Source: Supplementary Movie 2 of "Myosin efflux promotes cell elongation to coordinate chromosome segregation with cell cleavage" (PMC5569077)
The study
The authors film neuroblasts in dissected, slightly squashed brains of third-instar Drosophila larvae and study how myosin behaves during cytokinesis, in cells with normal chromosomes and in cells whose long chromatid arms trail behind. A neuroblast divides asymmetrically into a large daughter neuroblast and a small ganglion mother cell.

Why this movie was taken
To follow myosin at much finer time resolution than the study's usual 20 s interval. It shows one wild-type neuroblast with normal chromatids, already in anaphase at the start. The cell expresses Sqh::GFP, the myosin II regulatory light chain tagged with GFP; the display is inverted, so darker means more myosin. Single panel, one sagittal plane (not a projection), spinning-disk confocal, ×100 objective. One image per second; printed clock in min:s, 00:00 to 02:11. The clock does not start at anaphase onset. No DNA marker is shown and no scale bar is visible in the frames supplied.

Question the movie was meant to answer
Where is myosin in the cell during cytokinesis, and does its distribution change from second to second?

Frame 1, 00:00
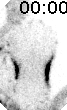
The neuroblast is in anaphase and has already gathered most of its visible cortical myosin into a contractile ring. The single sagittal plane cuts this ring twice, giving the two dense Sqh::GFP bands that face each other across the cell. Sqh is the regulatory light chain of myosin II, whose motors pull on cortical actin to constrict the equator. In other work, signals from the central spindle activate Rho1 through the exchange factor Pebble, and Rho kinase then phosphorylates Sqh to switch the motor on. Neuroblasts add polarity cues that clear myosin from the apical cortex before the basal cortex, helping to shift the furrow basally and make daughters of unequal size.

Here the cortex bends inward at both bands, so ingression has begun, but the neck is still wide. Each band is long and tapers along the flank, so the ring is still a broad belt. The polar cortex carries little myosin, and the cytoplasm holds a faint diffuse pool. The broader upper lobe is probably the future neuroblast and the lower one the ganglion mother cell, though no polarity marker confirms this.

Sampling every second tests whether myosin stays in the ring as it closes or also redistributes along the cortex towards the poles.

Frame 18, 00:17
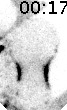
The ring is closing at a steady pace: the neck between the two Sqh::GFP bands narrows by roughly an eighth in 17 s, with no sudden step. Both bands stay dense as they move in, so myosin remains concentrated at the equator while it pulls. The presumptive neuroblast lobe rounds up and its shoulder meets the furrow at a sharper angle, as expected when a tense equator indents a softer cortex.

The new feature is weak myosin outside the ring. From about 00:11, a thin, patchy line runs from the ring's edge up the exposed flank of the larger lobe, and by 00:17 a separate small patch lies farther along it. Meanwhile the dense part of that band has drawn back towards the neck. Myosin may be flowing out of the ring's edge, or being newly recruited to that cortex; one plane cannot yet separate these. On the opposite shoulder, a small spot and, by about 00:16, a faint line back to the ring suggest the same spread, but neighbouring cells crowd that side. The smaller lobe shows only the tapering end of the exposed band.

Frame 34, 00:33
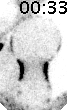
Cortical myosin now spreads along both flanks of the presumptive neuroblast, away from the furrow. On the exposed side, the earlier patches join by about 00:20 into a thin Sqh::GFP line continuous with the ring. From 00:28 its furrow-side part fades, leaving an isolated arc at mid-flank with only a faint trace at the shoulder, while its poleward end reaches the widest part of the lobe. The opposite flank follows the same course: the faint shoulder line still touches the ring at about 00:18, its signal lies farther up the flank by 00:25, and by 00:33 it is a clear cortical line separated from the ring by a gap.

This order on both sides favours myosin leaving the ring's edge and travelling poleward, probably with cortical actin, but successive local recruitment and release would look similar in one plane.

The ring itself stays dense while the neck narrows by about another seventh, so any loss has not stalled closure. The larger lobe is rounder, perhaps helped by this flank contractility. The smaller lobe still shows no comparable arc, only weak spots.

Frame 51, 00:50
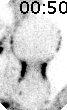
The ring is compacting as it closes. The neck between the Sqh::GFP bands narrows by roughly a quarter, and each dense band also shortens along the division axis, most clearly after about 00:44. The equatorial belt is therefore becoming a tighter ring, probably because its actomyosin contracts while its edges lose or release myosin.

Edge loss is plain on the presumptive ganglion mother cell side too. On the exposed flank, the thin tail that has tapered from the band since the start lingers until about 00:40, then fades as the band shortens; on the opposite flank, a tail at 00:47 is nearly detached by 00:50. These tails stay short and weak, so they are probably remnants left behind by the narrowing belt rather than outward flow.

On the larger lobe, the exposed arc keeps extending toward the pole, now past the lobe's widest part, and becomes patchy, but its furrow-side edge barely moves. The opposite arc stays in place and breaks into clumps. A band travelling as a unit no longer fits: the leading edge advances faster than any clump behind it, so myosin is spreading poleward, by outflow or by recruitment ahead of the arc.

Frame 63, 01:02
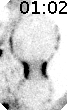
The ring keeps closing, but its two sides now contribute unequally. The neck narrows by about a sixth, almost entirely because the Sqh::GFP band on the neighbour-covered flank moves steadily inward while the exposed one hardly shifts. Uneven ring tension, or different resistance from surrounding cells, could produce this. The bands bow into the neck but no longer shorten along the division axis, so the compaction I described earlier has paused while constriction continues.

The covered band loses its tail on the presumptive ganglion mother cell side by about 00:58, and its dense neuroblast-side edge flares outward instead. The exposed band gains a small foot on the ganglion mother cell side. Myosin at the ring's edges is therefore being rearranged locally, perhaps by release and recruitment. The stronger haze across the neck is probably ring signal from outside the focal plane.

On the larger lobe, the covered clumps merge into a line, while the exposed arc weakens and reaches slightly farther poleward. Neither arc leaves its flank, again arguing against a band moving as a unit.

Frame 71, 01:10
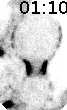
The ring now closes faster than at any earlier time: its outer width shrinks by about a tenth in 8 s, roughly one and a half times the previous rate. It is tightest on the presumptive ganglion mother cell side, so the Sqh::GFP bands start roughly parallel and end as a funnel, splayed toward the neuroblast. They shorten only slightly. The clear gap between them narrows by roughly a third at its tightest, partly because the bands thicken inward, as expected if myosin packs more densely while the ring shrinks, although out-of-focus ring could add to it.

The exposed band loses its ganglion mother cell-side foot by about 01:07, as a separate patch settles on that cell's flank. Myosin may be leaving the ring's edge here too, or being recruited locally; this patch outlasts the earlier tails.

On the neuroblast, the covered arc retreats from the furrow and its dense part shifts poleward, while the exposed arc becomes more continuous. The covered side of the ring still does most of the closing. The lobe now shifts toward the exposed side, which could contribute, but it did not shift that way earlier, so displacement does not explain the one-sided closure that began before it.

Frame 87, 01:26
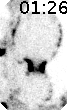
The ring's fast closure ends at about 01:12 and its outer width then shrinks at less than half that pace, by only about a tenth over the interval. The clear gap between the Sqh::GFP bands still narrows by roughly half, so the bands thicken inward, consistent with myosin concentrating in a shorter circumference. The exposed side moves in again, so the one-sided movement was temporary. Signal bridging the neck on the ganglion mother cell side is probably nearby ring entering the optical section.

Myosin continues to appear beyond the ring. On the presumptive ganglion mother cell's exposed flank, separate spots become a thin, patchy line by about 01:21, which persists. This cell thus acquires a cortical arc too, later and weaker than the neuroblast's. A foot also forms at the covered band from about 01:15.

On the neuroblast, the covered arc splits at about 01:11. Its furrow-side piece dims in place, while the main piece moves clearly poleward by about 01:23, condensing into a focus with a tail toward the pole. The ring moves much less, so this fits travel along the cortex, or loss behind and recruitment ahead. The exposed arc stays put. A spur at the covered ring edge at 01:23 gives way to a detached patch, perhaps shed myosin or a neighbour's.

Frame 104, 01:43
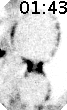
The ring is still tightening at the slower pace it adopted after about 01:12: its outer width falls by roughly an eighth and a narrow neck remains. Sqh::GFP joins the two bands on the presumptive ganglion mother cell side from about 01:29, yet a paler gap separates them again by 01:43. That bridge was therefore probably nearby ring passing through the optical plane, not a sealed neck. Resistance from material in the neck, such as compacted midzone microtubules, might explain why the pace has not recovered, though none is labelled here.

Myosin at the ring's edges keeps rearranging. The detached patch by the covered edge moves towards the ring and merges with its neuroblast-side arm by about 01:37, which weakens my suggestion that it was shed; the arm then fades and frays. On the ganglion mother cell side, feet now mark both bands.

The ganglion mother cell's exposed arc condenses into a focus farther from the ring, probably by clustering or local recruitment. The neuroblast's arcs persist on both flanks, so cortical myosin has outlasted most of the constriction.

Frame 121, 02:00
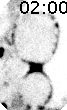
The ring has closed to the limit of what this plane can resolve. The pale gap between the two Sqh::GFP bands fills by about 01:52 and stays filled, now through the whole depth of the neck. The earlier bridge reopened and lay on one side, so this one more likely marks real convergence. The ring's outer width falls by about a seventh, at nearly the same pace as before, so closure has continued without stalling. The daughters may still share cytoplasm through a small pore, because the saturated signal would hide one and no membrane is marked.

The presumptive ganglion mother cell now gains cortical myosin just as the ring finishes. Its exposed arc lengthens and by about 01:57 joins the ring's foot in a continuous line. Outflow from the ring or local recruitment could fill that gap.

On the neuroblast, the covered ring arm thins along the new interface. The exposed arc breaks up, gathering into a dense focus at its poleward part, while the covered arc weakens. The oblique branch beside it probably belongs to a neighbour.

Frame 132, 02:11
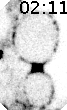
The ring has almost stopped constricting: its outer width falls by only about 6% in 11 s, roughly half the preceding pace, and Sqh::GFP still fills the neck. The two daughters are probably now joined by a narrow, myosin-rich bridge. In other work such rings mature into a midbody, with abscission later; neither is shown here.

Myosin at the ring's edges thins, leaving a more compact block. On the neuroblast side, the covered arm reaches farther along the new interface, its dense part drawing away from the ring while the link between them fades. This fits outward movement, though recruitment could contribute. The presumptive ganglion mother cell's feet weaken by 02:11, so its continuous line to the ring was brief, and its exposed arc becomes more diffuse.

On the neuroblast, the exposed focus weakens and splits into spots, while the covered arc strengthens. The oblique branch detaches and blurs, supporting its assignment to a neighbour. Both daughters thus still carry patchy cortical myosin that reorganises within seconds.

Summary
Myosin II pulls on cortical actin at the equator and pinches the neuroblast in two. At 00:00 most visible Sqh::GFP already lies in a broad ring, cut twice by this plane. By 02:11 the ring's outer width has fallen to somewhat over a third, and it spans roughly half its original length along the division axis, so it compacts while constricting. Closure is not uniform: it is one-sided from about 00:50 to 01:08, fastest around 01:02–01:12, then runs at less than half that pace. The neck fills with signal from about 01:52, although a small pore could remain hidden.

Weaker myosin also appears outside the ring. It leads from the ring onto the presumptive neuroblast's exposed flank from about 00:11 and onto its covered shoulder by about 00:18, then persists as patchy arcs whose poleward ends advance. The presumptive ganglion mother cell shows only spots and brief tails until about 01:07, when a lasting patch settles; a thin arc follows by 01:21. At 02:11 both daughters, unequal in size as expected, still carry cortical myosin and are probably joined by a myosin-rich bridge.

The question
The movie answers clearly where myosin is in this plane: densest in the ring throughout, and also on the lateral cortex of both daughters while the ring closes. Compare 00:00, with little beyond the ring, with 00:33, 01:10 and 01:43. It also shows the distribution changing within seconds, as tails form and fade, arcs cluster and feet come and go.

The direction of spread is clear on the neuroblast. On the exposed flank, the leading edge moves steadily from the ring's shoulder at 00:11, past the widest part of the lobe at about 00:35, to roughly two thirds of the way to the pole by 01:02, and spots lie nearer the pole by 02:00. The covered arc shifts poleward too, at 00:18–00:30 and again at 01:02–01:23. This supports outward flow from the ring, as later work on these cells describes (PMC10238489). It is not proof: exposed clumps drift more slowly than the leading edge, so recruitment may help, and material could enter from outside the plane. Saturated ring signal prevents measurement of ring loss, and this is one cell.

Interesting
First, the presumptive neuroblast changes shape: slightly wider than long at 00:33, it is longer than wide by 02:11. Contractile flank arcs could squeeze it along the division axis. I am moderately sure of the change but not the cause, since drift or tilt could contribute. Volumetric imaging with a membrane marker, plus laser cutting of an arc, would test it.

Second, lasting flank myosin appears about a minute later on the presumptive ganglion mother cell. The order is fairly clear here; its link to polarity is a guess. In other work, losing cortical myosin through loss of the Pebble isoform Pbl-B makes some ganglion mother cells abnormally small (PMC10238489), so the balance between the two sides may matter. Adding polarity markers, then repeating this in polarity mutants, would test the timing. Photoconverting ring myosin would show whether either arc comes from the ring.

Third, the ring closes unevenly, with a burst and then a lasting slowdown. Neighbour contact or compacted midzone microtubules might resist it. I am fairly sure of the uneven closure in this plane, but not its cause. Imaging the whole ring with tubulin, and comparing isolated neuroblasts, would separate these.

